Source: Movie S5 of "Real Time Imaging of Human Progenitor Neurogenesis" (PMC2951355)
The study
The authors grow human neural progenitor cells from fetal cortex (89 and 94 days gestation) as neurospheres for 20 weeks or more, then withdraw mitogens, plate them on laminin and follow individual cells by time-lapse imaging to ask how neurons arise in culture.

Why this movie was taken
The authors had filmed dissociated cells and wanted comparable recordings from whole neurospheres, where cell-cell contact is kept. Cells infected with a GFP lentivirus were mixed 1:500 with uninfected cells of the same passage, so only a few cells are visible. Spheres were plated on poly-L-lysine and laminin without growth factors. Single panel, widefield fluorescence shown in grey: bright is GFP, which fills the cell and reports no cell type or activity; unlabelled cells are dark. The methods give one image every 3 min for 2 or more days; the frames carry no clock or scale bar, and the interval between movie frames is not stated.

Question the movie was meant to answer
How do the shape, position and number of the labelled cells change over time in a plated neurosphere?

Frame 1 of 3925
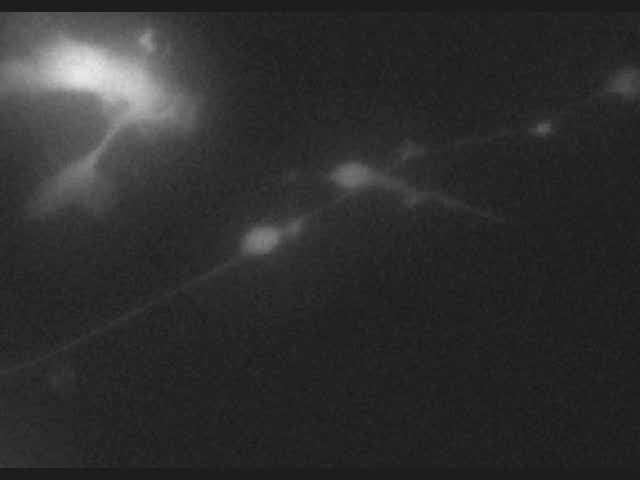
Human cortical progenitors divide as floating neurospheres while mitogens are present. Once these are withdrawn and the sphere settles on laminin, integrins can grip the substrate, and in such cultures progenitors typically leave the cell cycle or make a few last divisions, spread or migrate outward, and become neurons or glia. Because only about one cell in 500 carries GFP, each labelled cell can be followed among dark neighbours that still touch it and may guide or signal to it. The recording tests whether labelled cells move, reshape or divide in that setting; GFP alone cannot say which are neurons.

In this opening image the labelled cells are polarized, with at least two forms; whether it is the true start of the recording cannot be told from one frame. Two cells have small, compact bodies with slender processes: one lies along a long, thin fibre, and the other sends out a tapering process with a small side swelling. This is the shape of migrating neuroblasts or young neurons, though bipolar progenitors can look similar. The small swellings strung along the fine fibre beyond them could be varicosities, growth cones or other cells. A much brighter, broader cell or cluster extends a stalk that fans into a wide end, suggesting a spreading, glia-like or progenitor cell; defocus, probably from sphere thickness, exaggerates its breadth. A still image cannot show whether any of these cells has divided.

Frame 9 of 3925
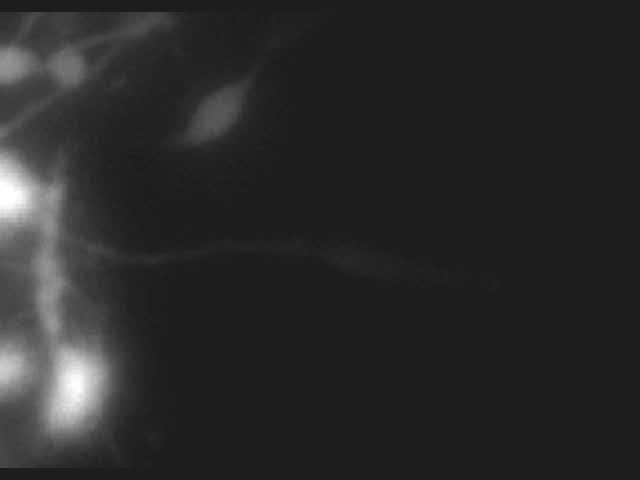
The opening image stands apart from the sequence: every cell body and fibre has been replaced within a few frames, far faster than neural cells migrate, so that image shows another moment or another field, probably a preview. The first note's cells are therefore not an earlier stage of these, and no migration or division can be read across this interval. The continuous record effectively begins here.

Labelled cells crowd along one side, probably nearer the sphere, while one spindle-shaped cell tapering at both ends lies apart from them; this shape fits a bipolar progenitor or migrating neuroblast, though its direction of travel is still unknown. A thin, wavy fibre leaves the crowd and ends in a faint, elongated swelling, which is either a growth cone at the tip of a long process or a dim cell body. Two compact bodies sit among fine fibres, and a thick process runs between very bright cells, perhaps radial glia-like. Differences in brightness probably reflect lentiviral expression and cell thickness, not fate.

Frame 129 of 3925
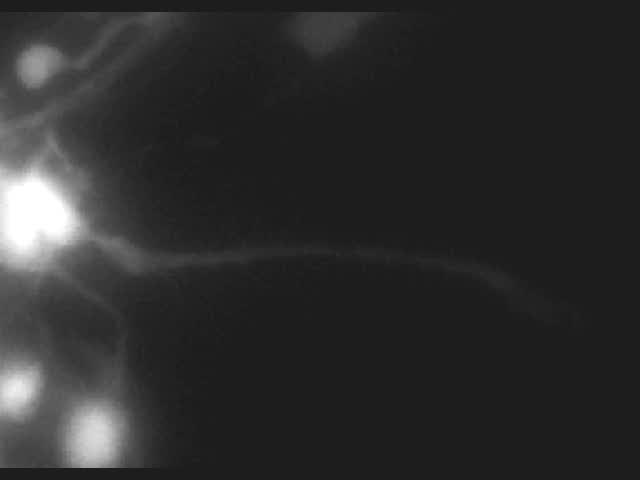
A thick bright arm that lay across the labelled crowd is being withdrawn toward the very bright cell, while a separate, dimmer cell prepares to leave along the long fibre. The arm shortens, bends into a hook and merges with the enlarging bright body, so it was not the stable, radial-glia-like link suggested earlier. It could be a retracted process or a second, elongated cell drawing in beside the first; overlap hides which. Actomyosin contraction and loss of adhesion probably drive this.

The long fibre's outer end advances quickly, hesitates, then advances again, like a growth cone, while a dim thickening emerges at its base from beside the bright cell. This suggests a cell body entering its own leading process, though the join is still hidden.

The brighter cell below moves away, and a thin, bent fibre becomes visible between it and the bright mass; it may be a trailing process of the departing cell or a process of another cell.

The isolated spindle cell compacts briefly, moves outward early and then stalls, consistent with stepwise migration. Of the two compact bodies, one shifts along the fibres; the other narrows and is lost from view, either moving away or out of focus. No division is visible.

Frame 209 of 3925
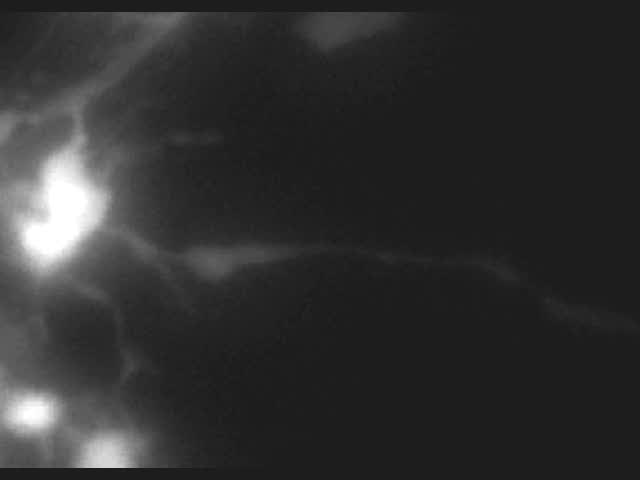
A cell is probably migrating out along its own long leading process, and its body now emerges from beside the very bright cell. The thickening at the fibre's base becomes a discrete, tapering swelling that moves outward, quickly at first and then more slowly, while the tip ahead advances until it leaves view. A thin process with a fine side branch links its rear to the bright mass; this may be its own trailing process or one sent out by a cell in the mass. In migrating neurons, microtubules and dynein pull the nucleus forward while actomyosin pushes from behind; a swelling moving within a neurite is less likely at this size.

The bright cell also shifts outward and stretches toward the fibre above, joined to it by a short process. Its body looks two-lobed, then continuous again, so division is not shown; two overlapping cells are possible. Below, the bent fibre puts out a small, branched side spur but continues faintly past it, so no loss of contact is shown. The round cell above leaves view.

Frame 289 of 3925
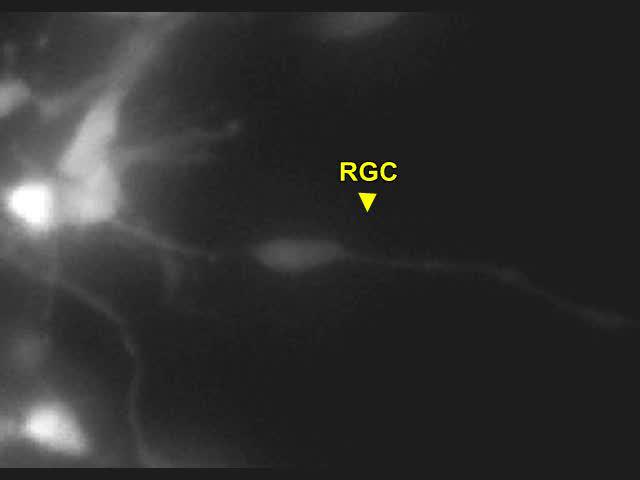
The very bright mass resolves into separate cells, as the compact one slides back toward the sphere from beneath or over a broader, dimmer wedge and then rounds up. This favours the overlap I suggested over division: daughters would normally inherit similar GFP, and I see no mitotic figure. The wedge tapers into the fibre above and holds out fine side processes, probably exploring for adhesion; a faint seam between its upper and lower parts suggests that it may itself be two cells.

The authors' label, RGC, presumably radial glial cell, corrects my migrating-neuron reading of the cell with the long process. Its body pauses, then advances again along that process while becoming a smooth spindle; the trailing process thins beside it until the link is hard to see. Radial glia are known to move their nuclei within a long fibre, and human outer radial glia can do so before dividing, but no division is visible here.

The bent fibre below runs unbroken out of view.

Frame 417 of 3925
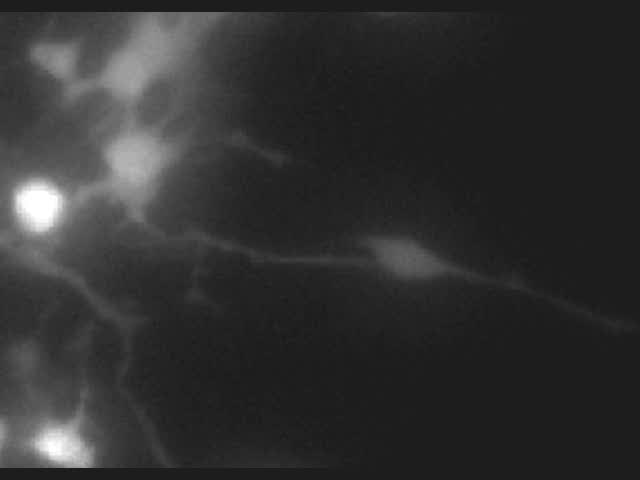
The wedge separates into two bodies, and the upper one draws back along its thick fibre while fine strands still bridge the gap. Their similar brightness would suit daughters of a division, but neither visibly rounds up first, so the parting of overlapping cells remains possible.

The labelled radial glial cell moves its body further out along the leading process, quickly at first and then more slowly. It shortens into an oval, then becomes a more angular spindle, with no sign of division. Meanwhile the lower of the two separated cells apparently extends a process toward its rear; the advancing tip bridges the remaining gap and the link becomes continuous. The process probably follows the faint trailing fibre by adhesion, though thickening of that fibre could contribute. GFP cannot show whether they are joined.

The same lower cell also probes outward with a second, growth-cone-like process that finally pulls back slightly. The very bright cell stays rounded without dividing.

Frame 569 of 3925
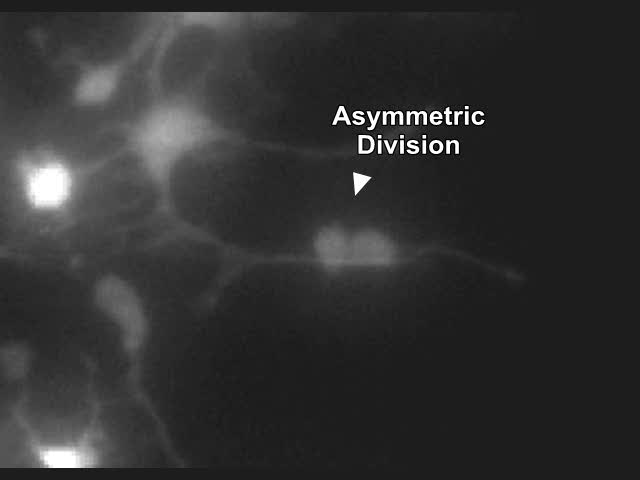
The labelled radial glial cell divides, the first division this recording clearly shows. Its body first stretches into a long spindle and slides outward; then, much faster, it springs back toward the sphere by two to three body lengths, withdraws its long leading process from view and rounds into a ball, as expected when mitotic cells loosen adhesion and stiffen their actomyosin cortex. In other work, human radial glia usually keep their fibre through mitosis, whereas earlier neuroepithelial cells retract and regrow it (PMC5290330); here any remaining thread is too thin to see. The straight fibre under the ball is continuous with the neighbour's process and so is probably not a mitotic fibre.

The ball splits into two daughters of similar brightness, stacked obliquely across that fibre; they then swing to lie along it. The one that began farther from the fibre becomes the outer daughter and starts a fine new process beyond the old tip, while its sister makes only short, branched projections. The authors call the division asymmetric, and this difference in process growth is its first visible sign.

Meanwhile the neighbour's second process resumes growth. A cell body enters the bent fibre from the sphere side and moves along it, so the fibre is probably this cell's leading process.

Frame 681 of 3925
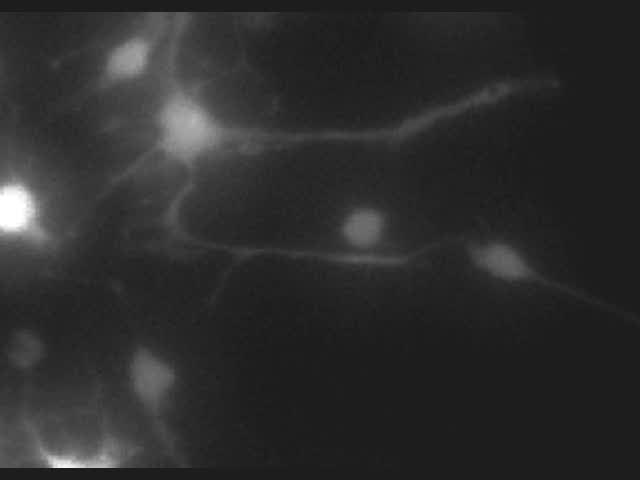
The two daughters now diverge clearly: the outer one drives out a long process and leaves, while its sister stays compact near the birth site. The new process lengthens rapidly behind an advancing tip and leaves view before the bodies part, so it looks regrown rather than simply inherited, although a thread too thin to see could have guided it. The outer daughter then breaks away, pauses as a wedge and moves on as a spindle, thus resuming a radial-glia-like form. The inner daughter briefly puts out short projections, crosses the fibre from one side to the other and ends round, without a visible process. Unequal inheritance of adhesion or polarity proteins could explain this, but shape and GFP do not establish fate.

The fibre stays in place as the inner daughter leaves it, supporting the view that most of it is the neighbour's process. A faint strand may still reach the outer daughter.

The neighbour's other process thickens and advances, then slows. The very bright cell briefly extends and withdraws a process while moving sphereward; the cell on the bent fibre continues outward.

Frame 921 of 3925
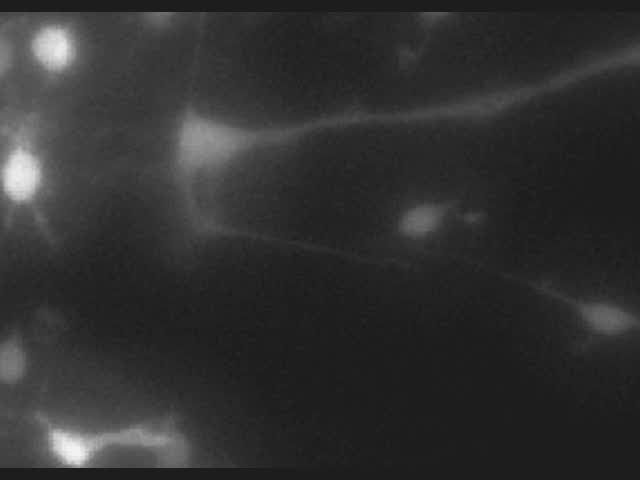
The two sisters now behave differently: the inner daughter samples its surroundings in several directions, while the outer one keeps a bipolar axis. The inner daughter, labelled multipolar by the authors, stays round at first, then quickly puts out several thin processes, loses some, and ends with one branched tip. Such turnover, probably actin-driven, resembles the multipolar intermediate progenitors of developing cortex, but shape alone cannot show whether it will divide again or become a neuron.

The outer daughter, still labelled RGC, moves outward, pauses while becoming angular with short side processes, then jumps ahead and resumes a spindle. The strand behind it is now clear, making a trailing process likely, though its origin remains hidden.

The neighbour becomes a wedge as its upper process grows out of view; its lower process thins, suggesting reinforcement of one axis. Another bright cell enters from the sphere side, and a bright cell below spreads a thick arm. The cell on the bent fibre stalls and is lost, possibly overlapped by that arm's broad end.

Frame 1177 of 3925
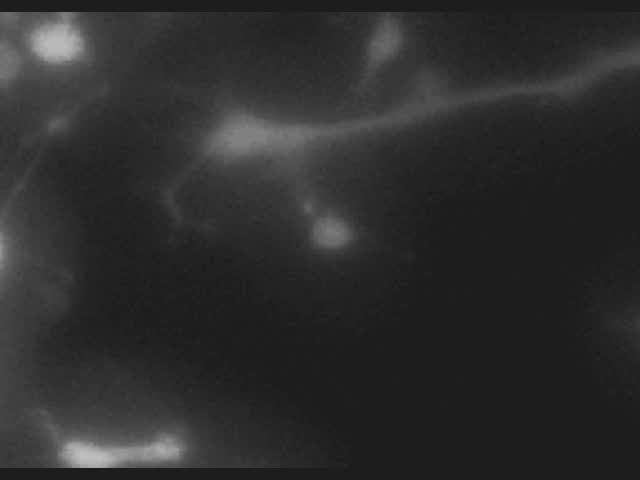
The inner daughter is migrating back toward the sphere, opposite to its sister, apparently by choosing one of its many processes. It stays put while its tips turn over, then sends a long, thin process toward the neighbouring cell; only then does its body follow, fairly quickly at first and slower later. A process leading the body suggests traction through adhesion, with motors hauling the nucleus behind. It ends rounded, one process pointing to the neighbour, though contact is unproven. It has not divided, so progenitor and young neuron both remain possible.

The outer daughter loses its clear trailing strand, becomes angular with side processes and leaves view, so its bipolar shape was less constant than I suggested.

The neighbour repolarizes: its body slides into the thick outward process and elongates, the upper process disappears, and the lower one becomes a short, bent tail. The very bright cell withdraws sphereward out of view; the beaded fibre left nearby is probably its trailing process. A dimmer cell enters, tapering toward the neighbour's thick process.

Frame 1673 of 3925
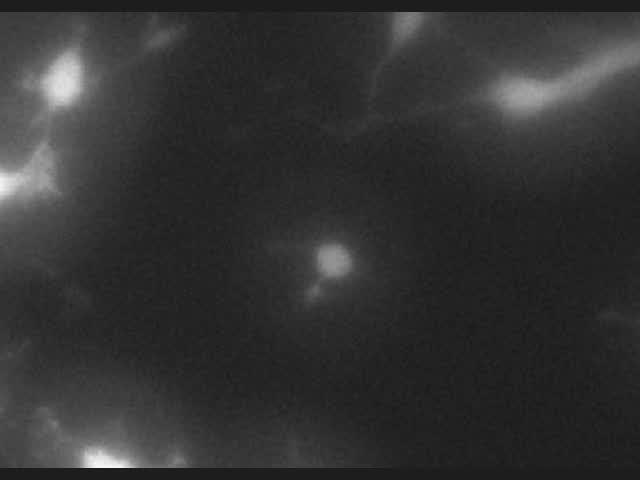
The inner daughter stops migrating and returns to sampling its surroundings, so its earlier run toward the sphere was a single bout rather than a settled direction. Its process toward the neighbour disappears, a short one forms on the outward side, and later a small-tipped one points away from the neighbour, while the body makes only a brief excursion. Probably no single process keeps enough adhesion to pull the cell. It is round but keeps putting out processes and does not divide.

The neighbour moves steadily outward through its thick leading process, then slows and becomes more compact. Its bent tail straightens and thins as the far end fades, probably through stretching, lost adhesion and withdrawal. The dimmer cell draws back, leaving a thin process that meets or crosses this trailing strand.

Nearer the sphere, a bright cell sends in a branched process, then its broad edge follows, perhaps the very bright cell returning. The cell below narrows its thick arm, sprouts side branches and retracts, so that arm was exploratory too.

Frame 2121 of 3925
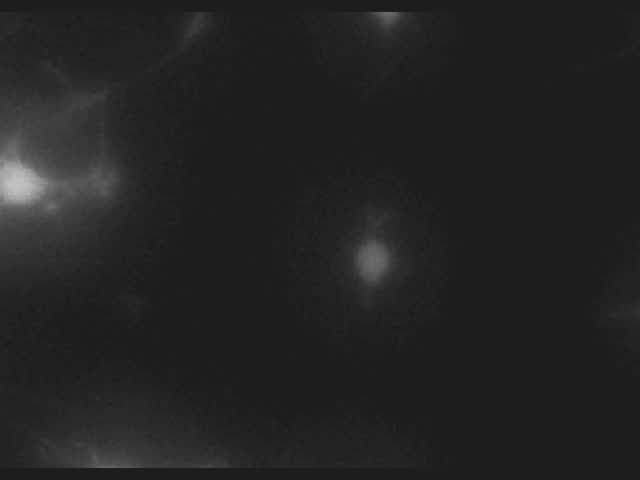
The inner daughter stays multipolar and undivided, still sampling without committing to a direction. It holds two roughly opposite processes, becomes triangular, rounds up with short projections, then ends with processes on opposite sides. Its body first shifts sphereward, then drifts outward about one cell width, so no process keeps control for long, probably because adhesions fail to mature. Its dimming is shared by the whole field, so it does not indicate a change of fate.

The neighbour keeps migrating outward and soon leaves view. Its long trailing process persists, then shortens from the sphere end and fades, supporting rear detachment and retraction. The dimmer cell advances as a spindle, then withdraws again.

Nearer the sphere, the lower bright cell rounds up, sends a process along the fibre beside its companion and stretches after it, then recoils. It ends with a broad, branched outward process, apparently tethered to that fibre by a thin strand, suggesting traction between competing contacts. Its companion becomes angular and leaves view.

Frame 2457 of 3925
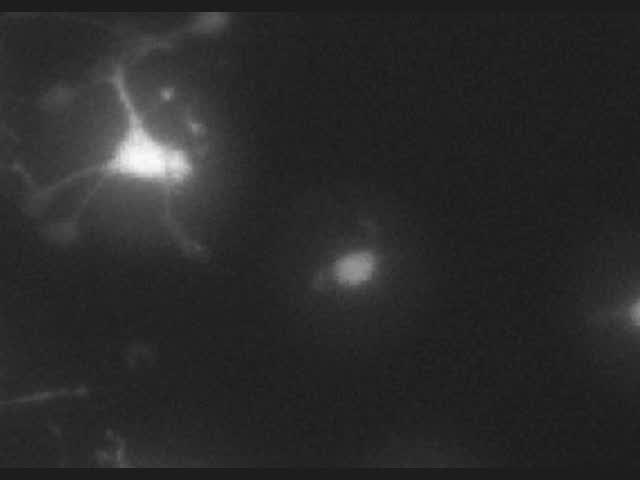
The bright cell near the sphere now migrates outward by two to three body widths while staying multipolar, so it is no longer held back by its tether. It shifts its broad, branched front toward the fibre above, then replaces it with a thick outward process, and later rounds up with several thin processes ending in small, growth-cone-like tips. The process meeting the fibre persists and thickens while others turn over, suggesting a stronger adhesion that anchors or guides the cell, though contact is unproven. The cell ends as a wedge bulging outward, with processes left behind it; nearby bright spots may be tips of very thin processes or fragments shed on retraction.

The inner daughter withdraws its opposed processes but keeps sampling: its body stays compact and nearly round while short projections appear and vanish on changing sides, so this is not mitotic rounding and no division follows. It drifts slowly outward, puts out a longer, branched process, then moves quickly sphereward by about one body width, away from that branch.

On the outward side, a process enters, withdraws and returns, followed by the edge of a body. It may be the neighbour or the outer daughter returning, but its identity is lost off-screen.

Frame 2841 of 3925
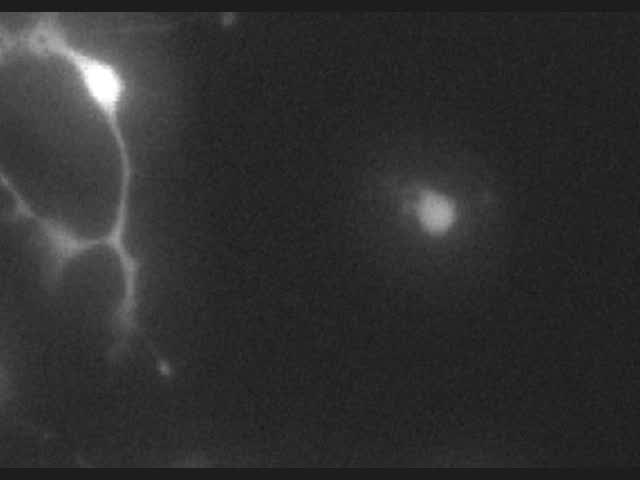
The bright cell gives up its outward advance and simplifies from multipolar to roughly bipolar, moving its body into the process that met the upper fibre. After a small outward shift it rounds, becomes a spindle, and travels about two to three body widths along that route and back toward the sphere side. Behind it, the branch point of the lower process stays nearly still while the shaft draws out into a long, smooth trunk. The body is therefore probably being hauled away from anchored branches by nucleokinesis. This supports my suggestion that the persistent contact guides the cell. A competing outward side process grows, then is withdrawn. The lower branch also thins to a thread behind its small tip, suggesting retraction has begun while the end still adheres.

The inner daughter reverses its sphereward run, moving outward quickly, then more slowly, by about two body widths in all. It briefly becomes oblong with an outward process, but rounds up again as one cell, so this is not division. The cell at the outward edge leaves view.

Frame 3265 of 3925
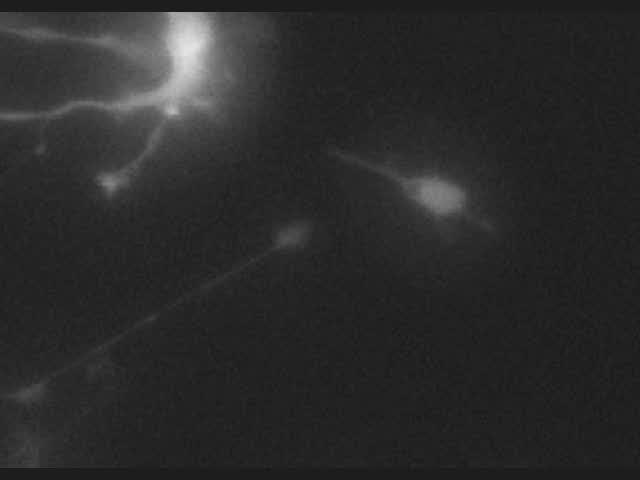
The inner daughter now changes from multipolar to bipolar without dividing or travelling far. It first puts out several short projections, then keeps two opposite processes; these shorten for a time before the sphereward one becomes the longer, tapering process. This axis lasts longer than most earlier ones, probably because adhesion and microtubules stabilize it. It could precede migration or neuronal differentiation, but shape cannot decide.

The bright cell's lower anchors give way: its branch point jumps toward the departing body, then shifts slowly as the outer thread retracts, supporting the retraction suggested earlier. After leaving view, the body returns further outward, with its old trunk apparently turned sphereward as a thick trailing process. A new branched-tipped process then grows from its base, so the earlier guided route was not a settled direction.

Below, a dimmer process advances quickly toward the inner daughter, then stalls short of contact. Its shaft thins and its tip rounds, suggesting a paused growth cone, although a small migrating body is possible.

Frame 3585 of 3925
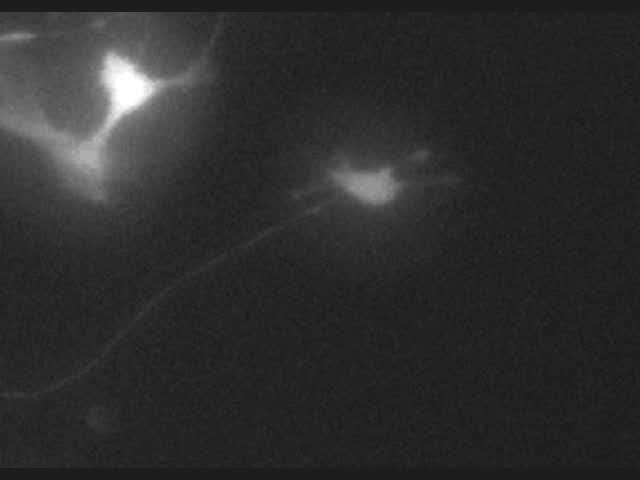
The inner daughter drops its bipolar axis and becomes multipolar again, so the axis was temporary. Its body stays put while a dim neighbouring process creeps up to its sphereward process; it then shifts quickly toward the sphere by about one body width, stops and ends as a wedge with fine processes on both sides. It has not divided. Adhesion to the arriving process may have helped pull it, but overlap does not prove contact, and its own process could have done the hauling.

The dim process resumes its advance, its rounded tip narrowing as it merges with the daughter's outline and no cell body following. This favours a growth cone over the small migrating body I considered; the later curved shaft probably carries less tension.

The bright cell withdraws its branched process and briefly puts out an outward one. Its trailing process thickens at a bend with a spreading tip, then its body compacts and moves rapidly toward that point, probably by nucleokinesis toward a new adhesion. A thin process trails outward.

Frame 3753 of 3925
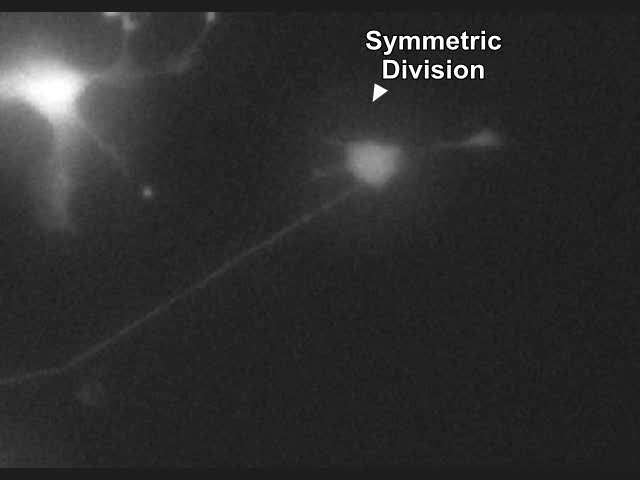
The inner daughter appears to prepare for mitosis, which would make it a still-cycling progenitor rather than a young neuron. Its wedge shortens, then the body rounds into a ball and stays round while most of its fine processes fade, consistent with mitotic loosening of adhesion and cortical stiffening. It ends broader and less circular, with short projections. The authors mark a symmetric division here, but two separate daughters are not yet distinguishable, so neither cleavage nor matching fates can be judged.

A swollen tip steadily advances on the outward side of the cell, in line with the dim neighbouring process that meets the body on its sphereward side. It is therefore probably the neighbour's growth cone, which has passed over or under the cell, rather than a process the cell keeps while rounding. The dim shaft straightens as the tip moves on, probably under tension.

The bright cell's body quickly reaches the bend, supporting nucleokinesis, then rounds and later shifts sphereward along its thick process. It extends a thick lower process and a thinner outward one, whose shaft fades behind a shrinking tip, suggesting withdrawal. Branched tips remain along the fibres it left behind.

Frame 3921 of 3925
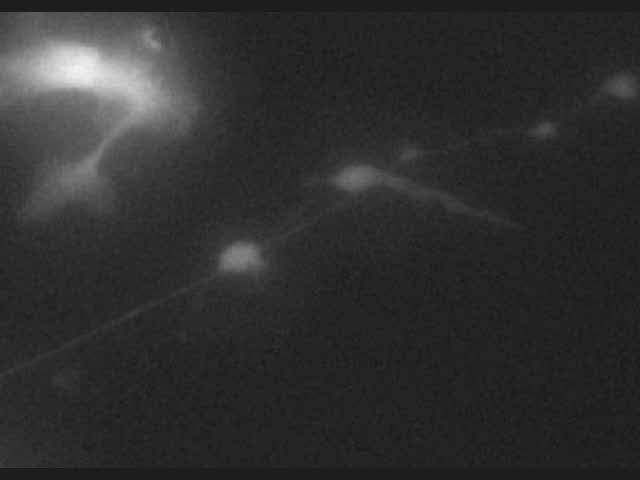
The inner daughter completes its division, confirming the suspected mitosis and showing that it was still a cycling progenitor. Its body becomes a smooth ball without visible processes and holds that shape, then quickly resolves into two daughters of similar size and brightness. The authors call both neuroblasts; with the earlier RGC division, this fits indirect neurogenesis through an intermediate progenitor, although GFP cannot confirm neuronal fate. Symmetry here means matching fate, not behaviour: one daughter extends a tapering outward process and becomes a spindle, while its sister rounds and moves sphereward along the neighbouring fibre, which probably guides it.

The ball lifts clear of that fibre, which runs unbroken past it to the growth cone, so the outward process is indeed the neighbour's. It keeps advancing, leaving swellings along its shaft.

The bright cell loses one lower fork and shifts material, probably its body, into an outward branch. The remaining lower shaft narrows to a neck behind a broad end, suggesting tension on a lasting adhesion.

